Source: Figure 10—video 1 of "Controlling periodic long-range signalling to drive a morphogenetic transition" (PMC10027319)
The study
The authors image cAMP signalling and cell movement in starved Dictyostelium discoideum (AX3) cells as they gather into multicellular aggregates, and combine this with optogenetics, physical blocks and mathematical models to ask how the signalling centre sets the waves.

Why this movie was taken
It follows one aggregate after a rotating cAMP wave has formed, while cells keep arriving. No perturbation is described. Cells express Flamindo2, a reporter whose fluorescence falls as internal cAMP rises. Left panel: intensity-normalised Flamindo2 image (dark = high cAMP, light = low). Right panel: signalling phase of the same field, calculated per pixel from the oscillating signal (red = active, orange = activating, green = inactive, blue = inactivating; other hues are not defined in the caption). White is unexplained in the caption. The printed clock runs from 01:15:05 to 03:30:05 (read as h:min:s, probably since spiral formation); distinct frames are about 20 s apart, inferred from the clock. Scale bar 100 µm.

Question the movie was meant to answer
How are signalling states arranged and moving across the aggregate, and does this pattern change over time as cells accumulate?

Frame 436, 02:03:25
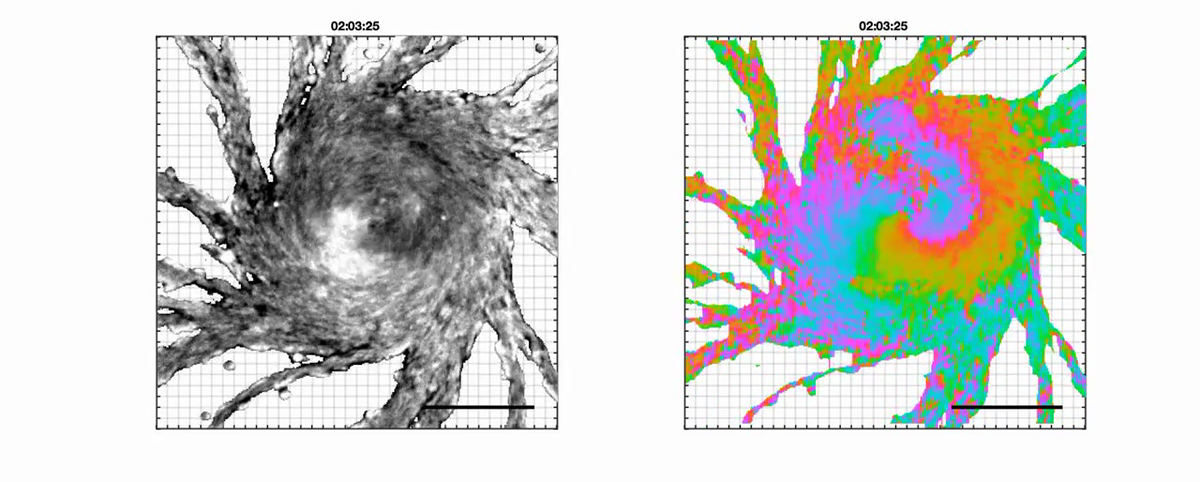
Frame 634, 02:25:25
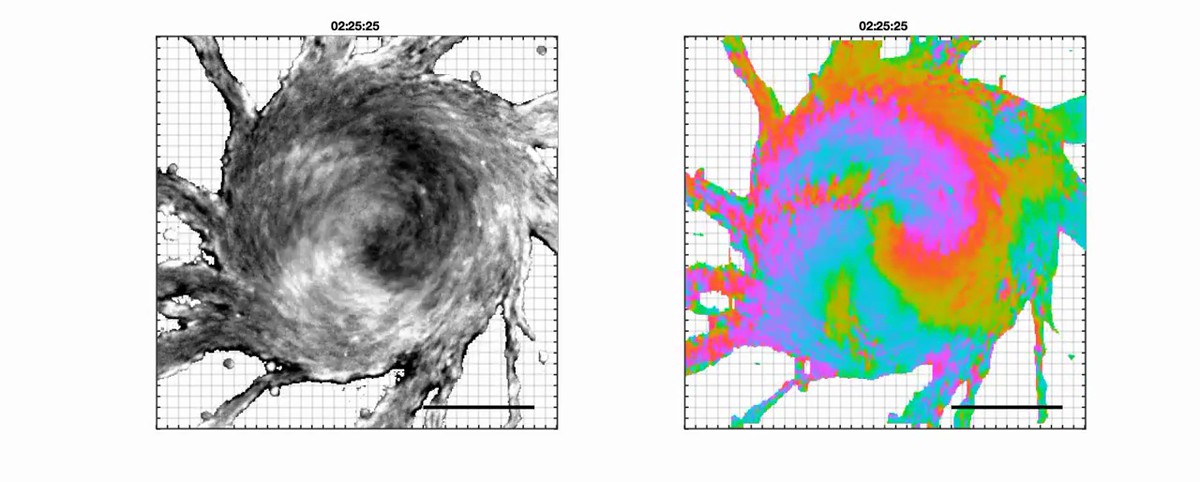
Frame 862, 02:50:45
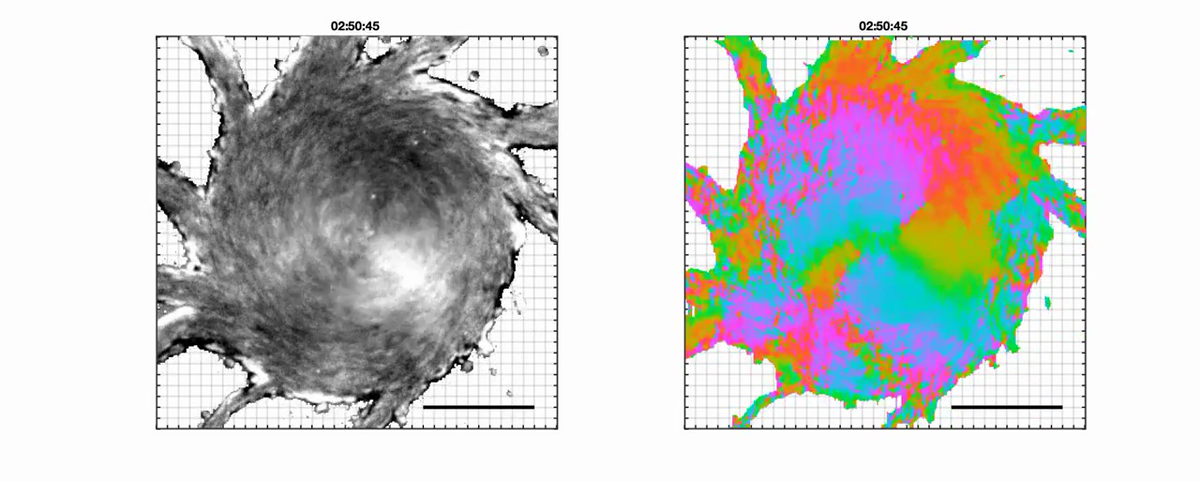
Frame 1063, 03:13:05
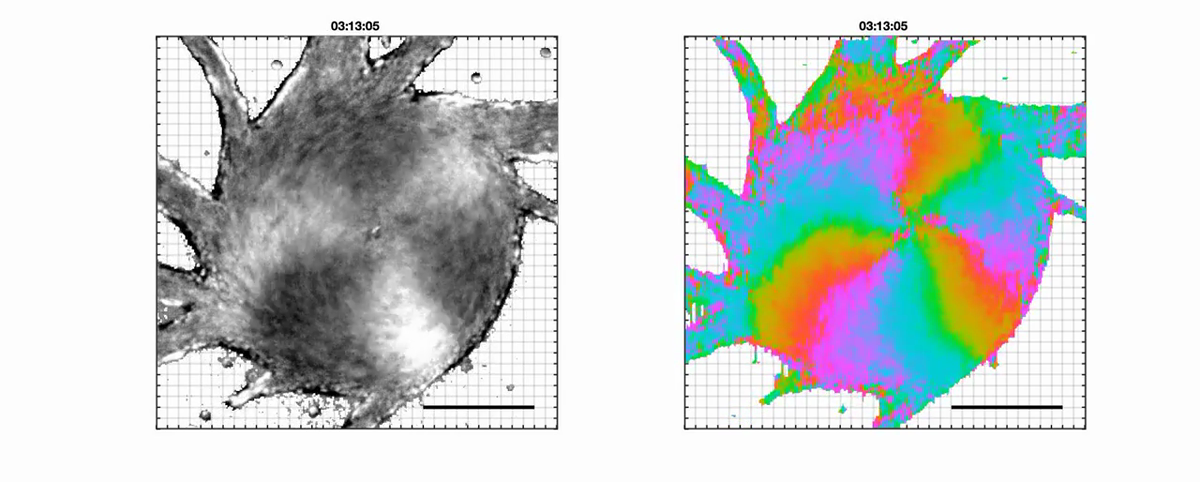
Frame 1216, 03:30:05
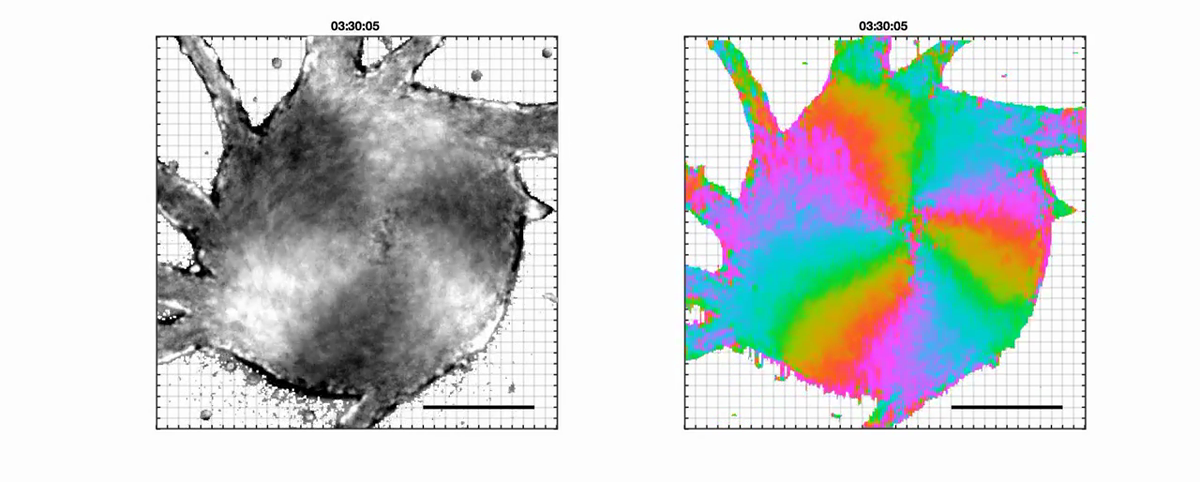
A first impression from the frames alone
Arm number triples but the firing period barely changes; the pattern turns about three times slower instead. Notes: cells fire about every 3 min 50 s with one arm, about 3 min during the switch, then 3 min 25 s, relaxing to 3 min 40 s, while a full circuit lengthens from under 4 to about 11 min. Inference: if a fixed travel time around the path set the rhythm, three arms should fire cells about three times as often. The period instead returns close to its earlier value, so a cell-intrinsic recovery or oscillation time probably sets the beat and the wave geometry adjusts to it. The brief speed-up followed by relaxation looks like a disturbed rhythm returning to a preferred value.

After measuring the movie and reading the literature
Three waves replace one; the beat keeps drifting
In one slime-mould aggregate, three slower rotating cAMP waves replace one while the firing rate stays roughly similar, as the paper says, but for a few waves the outer part fires about a quarter faster and then slows steadily, with no sign of settling at a preferred beat.

This rests on one aggregate and one switch; no second movie opened reaches this stage, and single-cell tracks could not be made.

As the aggregate fills, one rotating cAMP wave breaks down and three straight arms replace it. The first reader noted that arm number triples while firing rate barely changes. The pixels agree: phase winding is a steady 3 from frame 931, and the period at a fixed place is about 3.7 min before, about 2.8 at the switch and 3.65-3.76 at the end. A circuit lengthens from 3.7 to 8.5 and then about 11 min. The paper reports this headline with numbers and nearly the same argument.

What the paper's averages leave out is the time course. Separated by arm number, the one-armed wave does not speed up; it holds 3.7-3.9 min until it fades, while the three-armed wave is already at about 2.8 min (the phase panel agrees). So the 'brief speed-up' is one wave taking over from another. A synthetic takeover with known periods gave no false dip. The speed-up is seen at 35 of 36 positions at 81 um and 36 of 36 at 104 um, but these share about five waves under 3.4 min, and only 14 of 36 positions at 36 um fall below 3.2 min. It is not a clean whole-mound effect, and only two of four edge regions clearly follow it.

The three-armed wave then slows over about eight cycles. There is no plateau at a preferred value, and the published kymograph seems to go on to more than 4 min by 4 h, read by eye. With three arms, spacing is fixed, so waves are travelling more slowly. A widening centre is not the reason in this movie: the disordered core shrinks, then holds its size, while the period still lengthens. Ageing of the cells or thickening of the mound is untested.

Cells circulate against the waves, so in a frame moving with them the period is about 3.5, 2.6, then 3.4 min at 81 um. Firing is bounded, since it nowhere near triples, but not conserved. A fixed circuit time is rejected; a firm intrinsic clock is not supported.

Shorter periods in loose mounds and longer ones in tight mounds are known (2.5 and 4.7 min), and a mutant that gains arms switches frequency. What remains is following period by arm number through one switch. The test is labelled cells in several mounds.

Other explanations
1) Cell-intrinsic preferred period with rebound (first reader). For: period change is small against a threefold arm change. Against: m=1 never speeds up; no plateau; apparent drift past the old value. 0.1.
2) Refractory floor as a limit, not a clock (near the paper's 'maximum frequency'). For: pixel medians never fall below about 2.7 min, cell-frame medians below 2.5; swing amplitude at 80-110 px is 46 grey levels when fast, 73 when slow, though mode mixing also lowers it. Against the stated 3.4 min floor: about 5 cycles are faster. As a bound, 0.6; compatible with the best explanation.
3) Widening core lengthens the path. Tested: the radius inside which m=3 is under half the ring variance shrinks from 58 to 30 px (frames 961-1081) then stays at 30 px to 1171 while the period still rises 3.46 to 3.76 min. Came out against; it is only a proxy for the core, and the published central hole grows later. 0.1.
4) Artefact of overlap, harmonics or filter. Synthetic mixtures gave no false dip. Pixel intervals at frames 865-955 may still be shortened by overlapping wave trains; slowing after 960 is not affected. 0.05.
5) Pixel versus cell period: counter-rotation shortens the cell-frame period 8-11% with three arms, about 4% with one at 81 um. A correction, not a rival cause.

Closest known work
PMC10027319 (source, opened): same arm switch, slower rotation and near-equal firing period; gives one average per regime.
PMC6345914 Hashimura 2019 (opened): nearest for the residue. Flamindo2 periods 5.62 min early, 2.47 in loose mounds (7 mounds), 4.70 in tight mounds (5 mounds). Same shortening then lengthening; in passages read, not tied to arm number or followed through a switch.
PMC6478855 Singer 2019 (opened): tgrB1-/tgrC1- aggregates go from one to two to 4-5 arms with sudden slow/fast switching; wild-type mounds called complex. Differs: mutant, no period per arm number.
PMC3732196 (opened): multi-armed spirals in a neuron-network model; not Dictyostelium.
Siegert & Weijer 1995 and Vasiev et al. 1997 cited in these papers; not opened.
Left as new: period followed per arm number through one wild-type switch.

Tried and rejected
M=3 periods at or before frame 901 rejected: probable harmonic leakage, and the synthetic control misreads 901. Widening core as cause of slowing: tested, came out against. Winding at r=110 px before frame 700 unreliable. Upper-left stream after frame 1050 and left-edge spectra partly at the band edge of about 7 min, not used. Single-cell tracking not possible at this resolution; a frame turning with mean flow used instead. First full-movie float conversion ran out of memory and was redone.

